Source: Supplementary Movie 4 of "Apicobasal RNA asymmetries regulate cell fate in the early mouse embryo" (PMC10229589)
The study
The authors film living preimplantation mouse embryos (wild-type FVB/N) to find out where RNA sits inside the cells, how it moves, and whether this relates to the fate the cells take.

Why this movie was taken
It is part of the real-time tracking of RNA foci in outer cells (blastomeres) of the 16-cell embryo. One outer blastomere is shown; no drug treatment is stated. Magenta is RNA in general, labelled with the injected live dye F22, which does not distinguish RNA types. White is Membrane-GFP, marking cell membranes. There is a single panel; printed labels put the apical side (facing outside the embryo) at the top and the basal side at the bottom. Arrowheads, where present, were added by the authors. Scale bar 5 µm. The printed clock (minutes:seconds.fraction) runs from 00:00.00 in the first frame to 03:04.06 in the last. The exact frame interval is not stated for this movie; the file contains many repeated frames.

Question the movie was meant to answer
How do individual RNA foci behave over a few minutes in different parts of an outer blastomere, and do they move, how far and in which direction?

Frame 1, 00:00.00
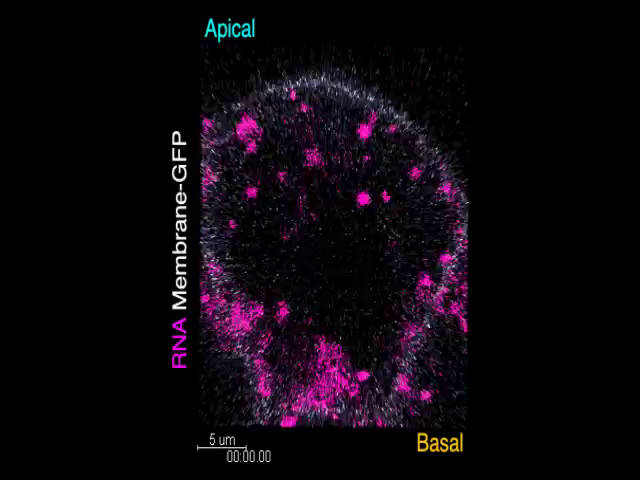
This outer blastomere of a 16-cell mouse embryo is polarised. Its domed apical surface faces outside the embryo, while its sides and base contact neighbouring cells. In other work, outer cells like this one mostly contribute to trophectoderm, and when they divide asymmetrically the basal daughter can be internalised, so where RNA sits could bias what each daughter inherits. RNA in such cells is packaged with proteins into particles that may diffuse, be held in place, or be carried by motors along microtubules, sometimes riding on organelles. Tracking foci over about three minutes tests which behaviour dominates in each region.

At the start, RNA is already unevenly arranged. Beneath the apical membrane, F22 marks separate, compact foci, mostly about 0.7–1.3 µm across, plus one broader cluster of about 2 µm at the apical shoulder, with clear cytoplasm between them. Toward the base, RNA gathers into larger, denser masses several micrometres wide, some close to the lateral membranes, where a neighbour's RNA may contribute. The large RNA-poor centre is probably the nucleus, though no nuclear marker confirms this and no bright nucleoli stand out; it leaves cytoplasmic RNA mainly the periphery to travel through. F22 cannot tell mRNA from ribosomal RNA, and a single time point cannot show whether the basal masses form by transport, local retention or slower turnover.

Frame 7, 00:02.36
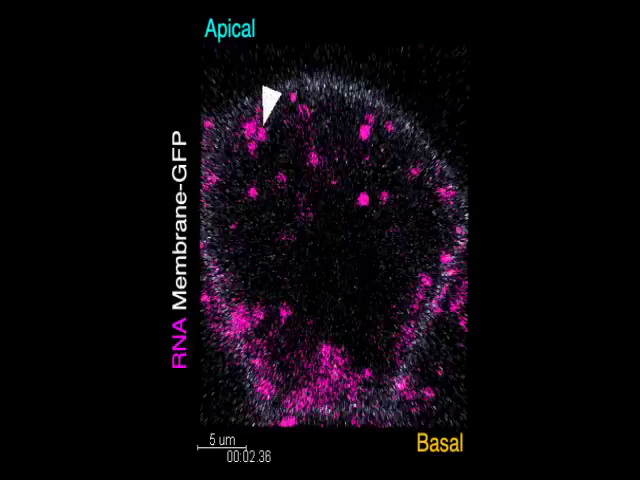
In the apical cytoplasm, one RNA cluster is loosening or rearranging while most foci around it hold their positions. The broad cluster near the apical shoulder, a little over 2 µm across at the start, becomes lobed by 1.18 s. By 2.36 s a compact focus, the one the authors point to, stands out on its inner side, still touching the rest. The large spot was therefore probably several RNA particles packed together rather than one granule. The focus may be starting to leave, or the cluster may simply have turned or shifted in depth.

The isolated bright foci deeper in the cell move by no more than a fraction of a micrometre. Motors in other cells often carry cargo at about 0.5–1 µm/s, so a sustained run across the view would already be visible here. Slow diffusion and tethering both still fit. The basal masses keep their places, with only grainy, flicker-level changes inside them.

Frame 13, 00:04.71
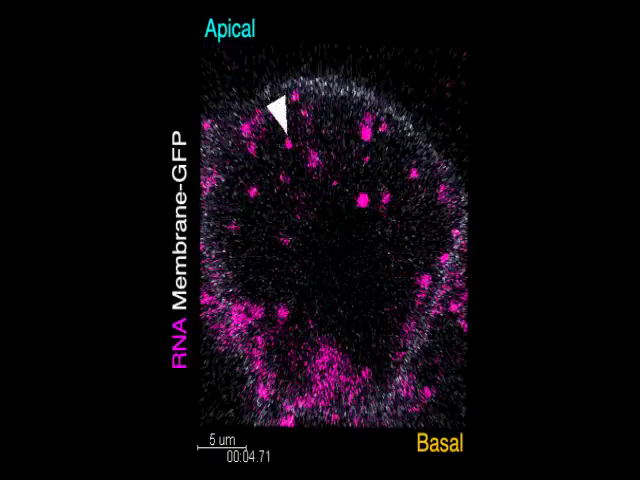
One RNA focus has left the apical shoulder cluster and is travelling alone through the subapical cytoplasm, which favours departure over the cluster merely turning. The focus, just under 1 µm across, separates by 3.53 s and by 4.71 s lies nearly 3 µm away, heading toward the middle of the apical region and slightly basally. It covers about 1 µm in the first step and nearly 2 µm in the second, averaging about 1.2 µm/s. Its remaining cluster is smaller, supporting the idea that the large spot was several particles packed together.

Neighbouring foci shift only fractions of a micrometre, so bulk cytoplasmic flow or cell drift cannot explain this run. Free diffusion of so large a particle would rarely carry it this far, this straight. A motor on a microtubule is the likeliest carrier, perhaps moving the RNA on an organelle, but neither is labelled here. The basal masses stay in place.

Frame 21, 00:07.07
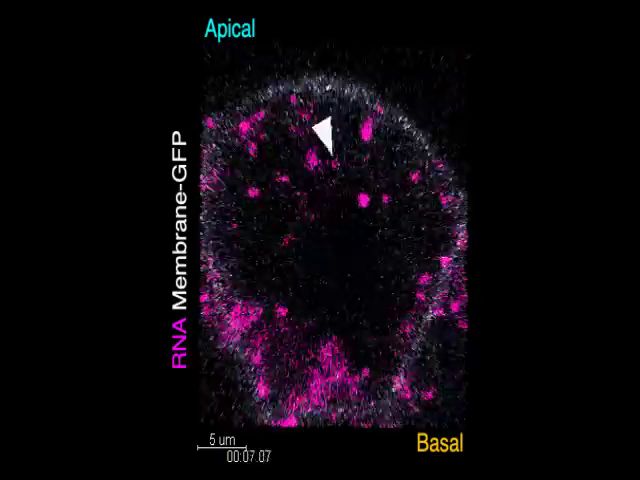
The moving RNA focus is probably still being carried, from the apical shoulder toward the cell's middle and deeper into the cytoplasm. By 5.89 s it has reached a larger, nearly stationary RNA cluster and can no longer be told apart from it. At 7.07 s a small focus, the one the authors now mark, appears about 2.4 µm beyond that cluster, on the far side. If it is the same particle, it has covered about 5 µm in 2.4 s, nearly double its earlier average speed, along a nearly straight path. The path does not follow the apical dome: the particle lay about 4 µm beneath the nearest apical membrane at 4.71 s and lies nearly 6 µm beneath it now, so transport is inward and has a basal component. In fly oocytes, microtubule-dependent RNA particles reach up to 2.2 µm/s (PMC5125753), so a motor can explain this speed, and free diffusion becomes still less likely.

Its identity through the encounter is inferred. The particle may have passed above or below the cluster, or touched it briefly; alternatively, it merged and a different piece left. The focus emerges dimmer, so it may have lost RNA or be moving away in depth.

The resident cluster is not dragged along, nor are the bright deeper foci. The basal masses also hold their places, so rapid transport remains selective.

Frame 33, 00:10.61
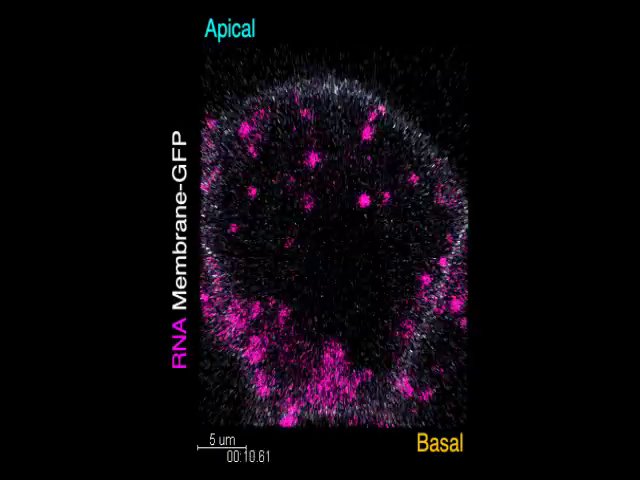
The travelling RNA focus probably keeps moving for one more step, then is lost from view. At 8.25 s the authors mark faint RNA signal about 2.2 µm further along and again more basal. That would keep its speed near 2 µm/s and bring its whole path to about 10 µm, ending roughly 6 µm beneath the apical membrane. The signal stands only a little above background, so this step rests largely on their tracking. By 9.43 s no focus can be followed. Because it dimmed over successive steps while neighbours stayed bright, a track leaving the imaged depth explains the loss better than bleaching; dispersal of the particle remains possible. How far it finally travelled is therefore unknown.

Small foci elsewhere also appear or fade in place, including one strengthening above the presumed nucleus, probably through similar shifts in depth. At the opposite apical shoulder, an elongated cluster becomes a chain reaching toward the membrane by 10.61 s, perhaps rearranging as the first cluster did. Large apical foci and basal masses largely hold position.

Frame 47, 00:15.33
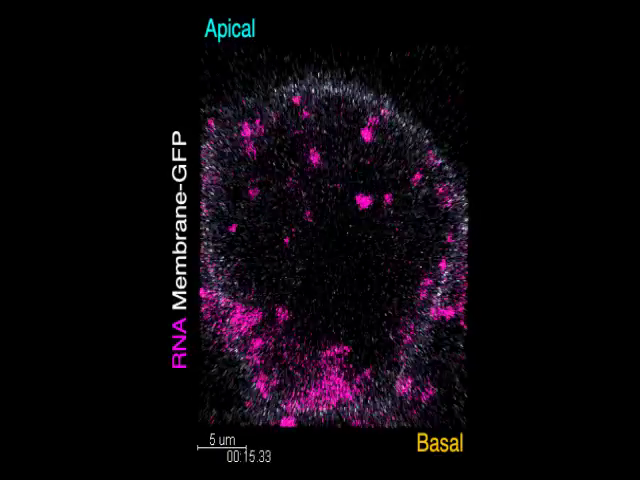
After the fast run, RNA in this blastomere shows mainly local rearrangement, with no comparable long journey. The bright central apical foci stay within a fraction of a micrometre, so fast transport is still intermittent and confined to a few particles, while most are probably tethered or crowded. The chain at the opposite shoulder persists with its large focus in place, so no piece has clearly left it.

Above the presumed nucleus, a focus lies about 0.8 µm more basal by 11.79 s and then stays there, close to where it was at 9.43 s. This is most simply jitter about one site; faint signal near the more apical site at 12.97 s also allows a second particle there.

The basal RNA keeps its overall territory but is not rigid inside. One dense clump along the lateral side loosens by 11.79 s and does not regain its shape, while the central mass's upper lobe thins by 15.33 s. Small shifts among many packed particles, or drift in depth, could explain both; neither shows net RNA transport toward or away from the base.

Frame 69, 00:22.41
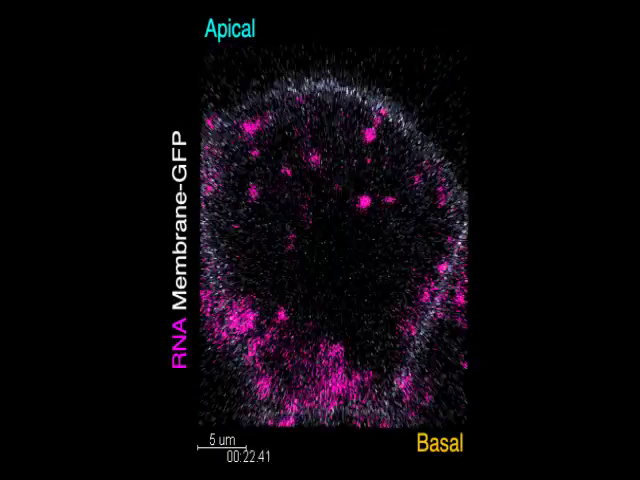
RNA in this blastomere continues to rearrange locally, with no new long run. At the apical shoulder that released the fast particle, the cluster's basal arm loses its link to the rest by 20.05 s, leaving a small focus about 2 µm from a more compact apical part. The focus sits close to where the arm already lay, so the connecting RNA probably shifted or moved in depth rather than the focus being carried off.

Other apical foci change mainly in signal: one beneath the membrane fades by 17.69 s, another strengthens between the shoulder and central foci from 16.51 s, and the large central focus dims. With little sideways movement, shifts in depth explain these more simply than assembly or breakdown. The brightest deep focus stays put, which favours tethering or crowding.

The basal mass's upper lobe fills out again by 18.87 s, so its earlier thinning was reversible and not lasting loss. The dense clump that disperses at the lateral contact lies beyond the GFP-marked membrane, so it probably belongs to a neighbouring cell.

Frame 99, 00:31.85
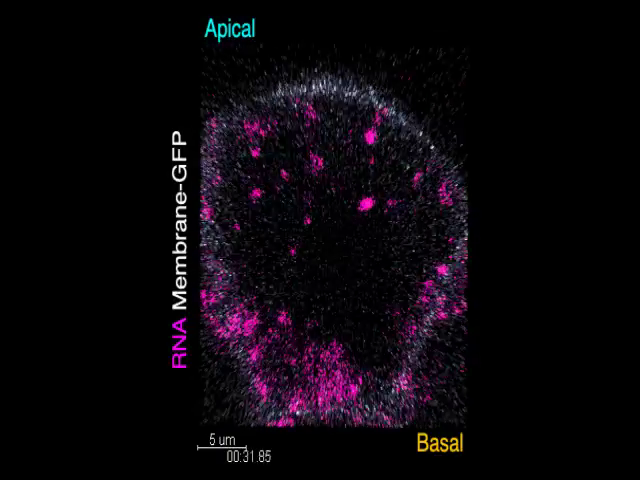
RNA in this blastomere stays in a confined, jittering state, with no second fast run. The brightest foci, including the deepest one, end within about 0.3 µm of where they were 9.4 s earlier, and part of that small shift is shared, so it is probably slight cell drift. Particles this large diffusing freely, even through viscous cytoplasm, would probably wander further, which supports tethering or crowding.

A small, faint focus at the apical edge of the presumed nucleus nearly vanishes at 22.41 s, is bright again at almost the same place by 24.78 s, then creeps only about 0.4 µm basally. That is about 0.05 µm/s, far below the earlier run, so blinking through a change in depth and slow local diffusion fit better than motor transport.

The shoulder cluster that released the fast particle loosens further from 27.13 s, yet no departing piece can be followed. The lateral clump also becomes patchier, while the central basal mass thins and refills, keeping its territory despite internal rearrangement.

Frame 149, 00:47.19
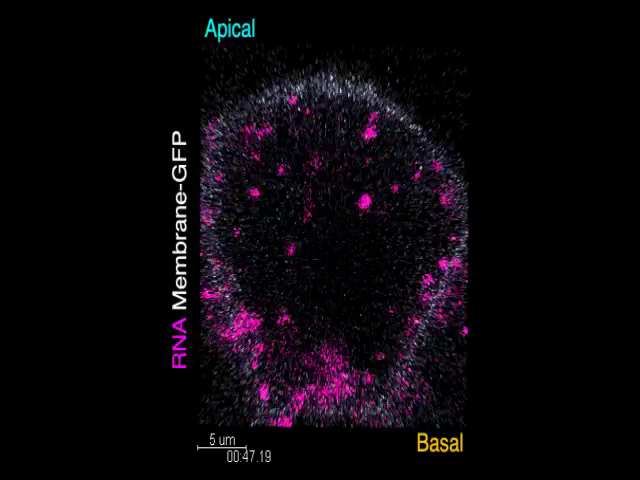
RNA in this blastomere continues to move mostly over short distances, and no focus makes another run like the first, although a run lasting only a second or two could be missed. The deepest bright focus ends only about 0.3 µm from its earlier site, consistent with continued tethering or crowding.

A fainter neighbour on its lateral side is the clearest candidate for displacement. It stays level with the bright focus until about 41 s, then lies almost 1 µm more apical by 44.83 s, most of that in a single step, and stops. A brief motor-driven hop or local diffusion could explain this, but its dim signal leaves its identity uncertain. The focus at the edge of the presumed nucleus brightens again without moving on, so it remains confined.

Near the basal-lateral membrane, loose RNA gives way to a compact focus by 44.83 s, which persists, through packing or a particle entering the imaged depth. The large basal masses keep their territories, favouring local retention over this period.

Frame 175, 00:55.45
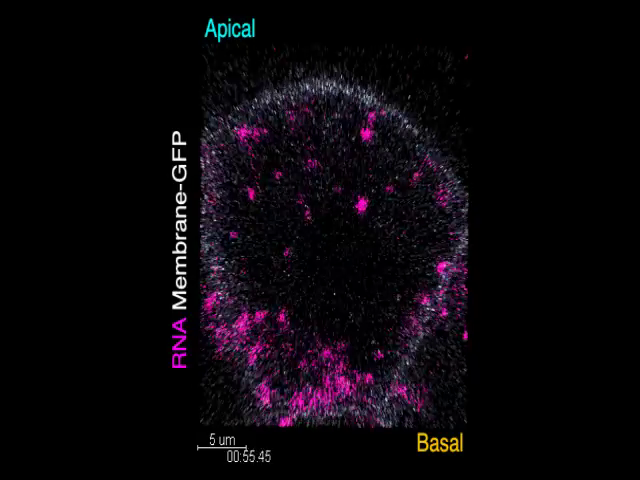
RNA in this outer blastomere divides into two behaviours: apical foci that stay almost fixed relative to one another, and basal masses that keep rearranging internally. The bright deepest focus, its fainter neighbour, the shoulder cluster and the focus by the presumed nucleus all shift together by roughly 0.4 µm, so most of this is drift of the cell. With that removed, little independent movement remains, which strengthens the case for tethering or crowding. The neighbour makes no further advance after its apparent hop.

Near the base, the lateral RNA mass separates into several patches by 51.91 s. Meanwhile, RNA along the basal margin of the central mass thickens into a dense clump by 54.27 s, then spreads into a broader band as the upper lobe thins. Particles may be shuffling locally over a micrometre or two, but changes in depth could look the same. The compact basal-lateral focus noted earlier loosens again, so its packing was temporary. No stream of RNA connects apical and basal regions.

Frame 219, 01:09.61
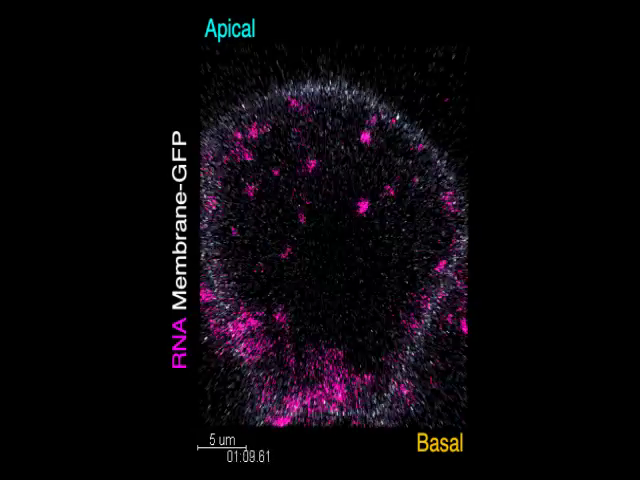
RNA in this blastomere mostly stays in local reservoirs while their internal packing changes. By about 01:06, a focus appears 1.5–2 µm basal to the shoulder cluster that released the fast particle. It is still there at 01:09.61, so no sustained run follows. A piece may have broken away, but no outward path is visible, and entry from another depth is equally plausible. Near the opposite apical membrane, a second focus, faint and intermittent since about 01:02, is clear at 01:07.25 while its deeper neighbour is still visible about 2.5 µm away, arguing against one particle moving between the two sites.

The bright deepest focus and the large apical focus stay within about 0.3 µm, still fitting tethering or crowding.

Toward the base, the lateral patches draw back into one compact mass by 01:09.61, so their earlier separation was not lasting dispersal. The clump between this mass and the central one fades from about 01:02 without visibly travelling into either. The central mass stays densest along its basal margin, which suggests local retention, although exchange through depth cannot be excluded.

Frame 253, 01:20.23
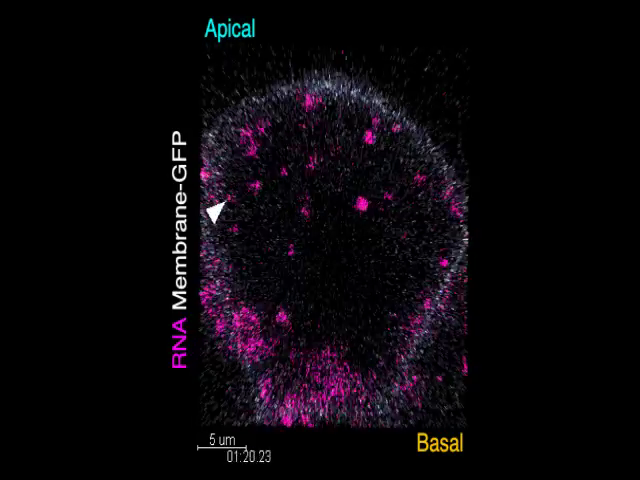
RNA in this blastomere is still mostly held in place, but a possible new traveller has just appeared. From 01:19.05 the authors mark a small, faint focus near the lateral membrane, basal to the shoulder that released the first fast particle. It does not stand out at 01:17.87, so it may have come from nearby RNA or moved in from another depth. By 01:20.23 it is brighter and about 0.6 µm more apical, which hints at apical movement, but one short step cannot separate transport from diffusion.

The bright deepest focus stays within about 0.2 µm, still consistent with tethering or crowding. Several foci nearer the shoulder shift about 0.5–0.8 µm toward the cell's middle, probably through slight deformation or rotation of the cell. One focus beneath the apical membrane shifts more, about 1.5 µm, mostly in the last few seconds, suggesting a local hop or regrouping.

The lateral mass breaks up and gathers again, while the central mass's dense basal clump spreads, so basal packing continues to rearrange within roughly the same territories.

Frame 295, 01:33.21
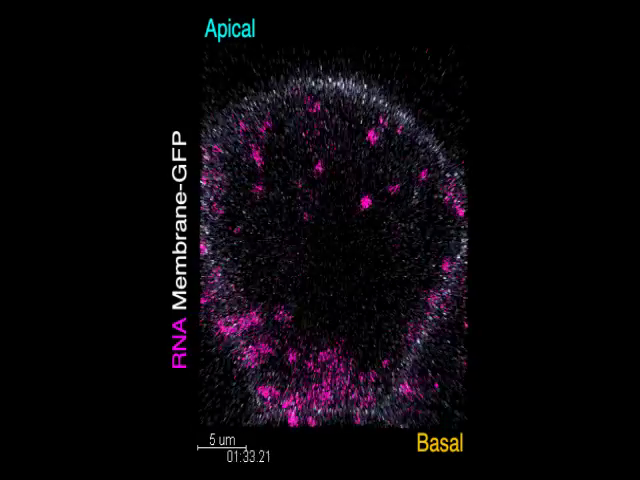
RNA in this blastomere makes a brief apical move near the lateral membrane, then a separate focus makes a small reversal near the presumed nucleus. The focus the authors marked beside the lateral membrane is next seen, and marked again, at 01:21.41 about 2 µm away, more apical and slightly inward. That is roughly 1.8 µm/s, as fast as the first traveller and too far for its neighbours' drift, so a motor-driven run is plausible. It is lost by 01:22.59, so its path is only two short steps and its identity is not certain.

The authors' mark then passes to another focus, nearly 8 µm away at the RNA-poor centre's margin. That focus was already present when the lateral one was marked, so the two are not one particle. It moves about 0.8 µm apically by 01:23.77, returns most of that distance by 01:26.13, and cannot be found from 01:27.31. Back-and-forth motor movement or local diffusion would fit; its loss probably reflects a change in depth.

The bright deepest focus shifts about 0.4 µm along with its neighbours, so it remains effectively anchored. The shoulder cluster's basal part separates, then is linked again by a thin chain. Toward the base, the lateral mass splits into two clumps and the central mass becomes patchier without a visible apical stream, consistent with local repacking.

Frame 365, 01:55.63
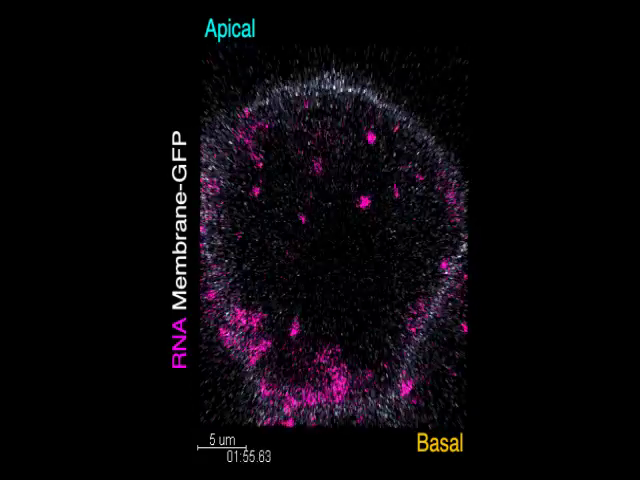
The basal RNA in this blastomere repacks slowly, and no new fast run is visible. The clearest movement is a focus between the lateral and central basal masses. It stays in place until about 01:40, condenses by 01:43.83, and ends roughly 1.6–2 µm away, more basal and toward the cell's middle. Averaging under 0.1 µm/s while the bright deepest focus stays within 0.2 µm, it is not simply following cell drift. Local diffusion or slow rearrangement fits better than a sustained motor run.

The lateral mass's two clumps link up again by 01:47.37, and the central mass thins on its lateral side while thickening along its base. RNA is probably shuffled within these reservoirs, though depth changes remain possible.

The central apical focus becomes diffuse again by 01:55.63, so its earlier compaction was temporary. The focus below the fast particle's source cluster strengthens with little displacement, as the cluster itself fades, but no RNA visibly passes between them.

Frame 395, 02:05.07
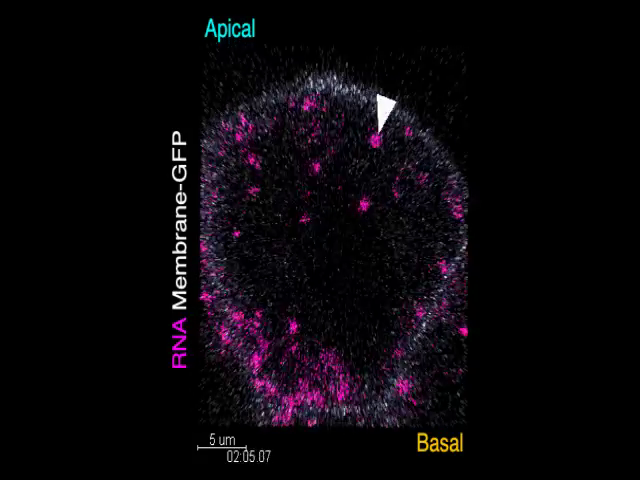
RNA in this blastomere still rearranges locally, but the authors now mark the large, bright apical focus, possibly as the start of another track. Over 9.4 s it creeps only about 0.5 µm, and the deepest bright focus shifts about 0.25 µm over the same time. It has not yet left its confined state, and one marked position cannot reveal a direction.

Beneath the apical dome, RNA gathers into a cluster 1.5–2 µm wide from about 02:00, and it persists. No particles can be followed into it, so local assembly and entry from another depth both fit. At the source shoulder, the chain of RNA breaks into separate clumps by 02:05.07, again without a visible departure.

Toward the base, the lateral mass loosens into smaller clumps, while RNA extends along the basal-lateral edge toward the central mass. This could be local spreading between reservoirs, but no directed flow is resolved. The focus between them stops its basal shift and ends about 0.4 µm back toward the apical side.

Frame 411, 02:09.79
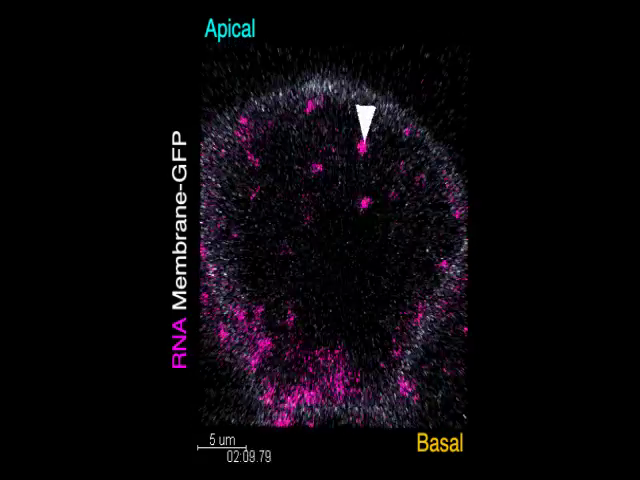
The large, bright apical RNA focus breaks from its confined state and begins to travel. Until about 02:07.43 it only creeps, by roughly 0.5 µm, slightly apically and inward. It then turns and moves basally toward the cell's middle, covering about 1.25 µm in two similar steps over 2.4 s, or roughly 0.5 µm/s. The deepest bright focus stays within about 0.2 µm and the central apical focus also ends close to where it started, so cell drift cannot explain this.

That speed suits a motor on a microtubule, slower than the first traveller. Two steps cannot yet exclude a random excursion or release from a tether. The focus stays compact and bright, so, unlike the first, its identity is secure. A large particle can evidently switch from near-immobility to movement, so its earlier confinement was not permanent anchoring.

Toward the base, RNA keeps repacking: the focus between the two masses dims and shifts about 0.6 µm apically, undoing part of its earlier basal shift, while both reservoirs hold their territories.

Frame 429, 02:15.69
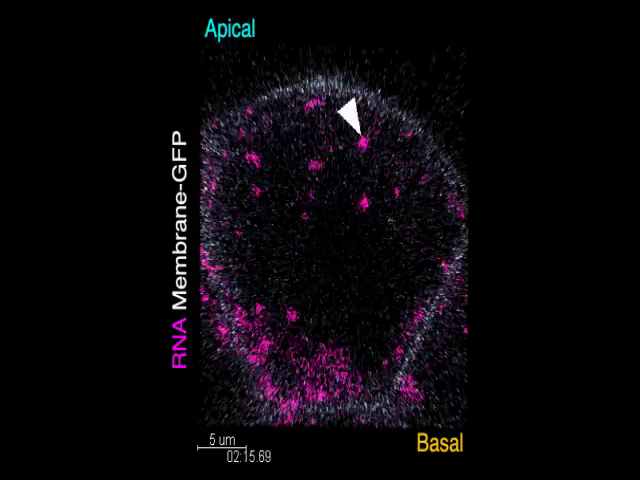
The marked apical RNA focus stops travelling rather than extending its basal run. It edges inward by only about 0.4 µm over nearly 5 s, then at 02:15.69 steps back apically and outward by about 0.65 µm, at roughly 0.55 µm/s, while the bright deepest focus barely moves. Its earlier basal move was therefore a short excursion, about 1.6 µm in all, not the start of a long journey. A motor that detached, or opposing microtubule motors on one particle, could produce this run, pause and partial reversal. Motion within a loose tether or local diffusion now fits nearly as well, so motor transport is less secure here than for the first traveller.

At the source shoulder, the apical part of the RNA chain fades from 02:14.51 while its basal clump persists in place; no piece can be followed away, so depth changes remain possible.

Toward the base, the focus between the two masses becomes compact again, now back near the apical-basal level it held before its slow basal shift, so neither its loosening nor that shift was lasting. RNA in the central mass spreads more evenly from its dense basal margin, consistent with continued local repacking.

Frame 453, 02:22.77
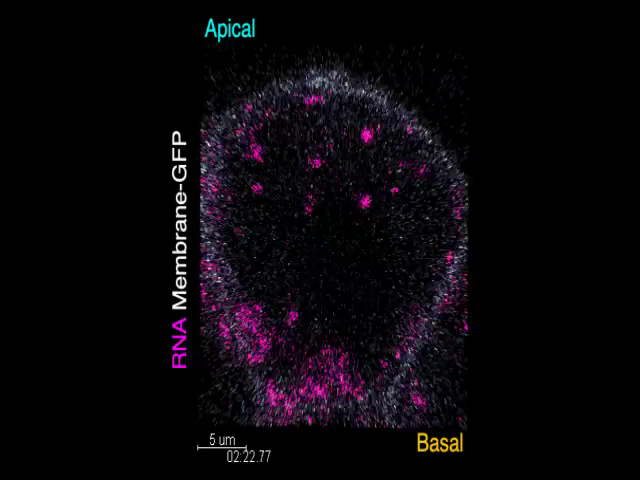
The marked apical RNA focus drifts back slowly instead of making another run. Over the 7 s to 02:22.77 it creeps about 0.6 µm apically and slightly outward in small, fairly even steps. The bright deepest focus shifts the same way by about 0.15 µm, so only about 0.45 µm is the marked focus's own movement, averaging less than 0.1 µm/s. Together with its earlier step back, this restores its apical-basal position and leaves it about 0.5 µm inward of where the excursion began. A return close to its starting region favours movement within a loose tether or local confinement; weak or opposing motors remain possible. The authors stop marking it after 02:19.23, though it stays bright and compact.

At the source shoulder, diffuse RNA reappears apical to the surviving clump and joins it by 02:22.77, so the chain's fading was not lasting loss.

Toward the base, the lateral patches merge into a broader mass by about 02:20, and the focus beside it stays in place, consistent with local repacking.

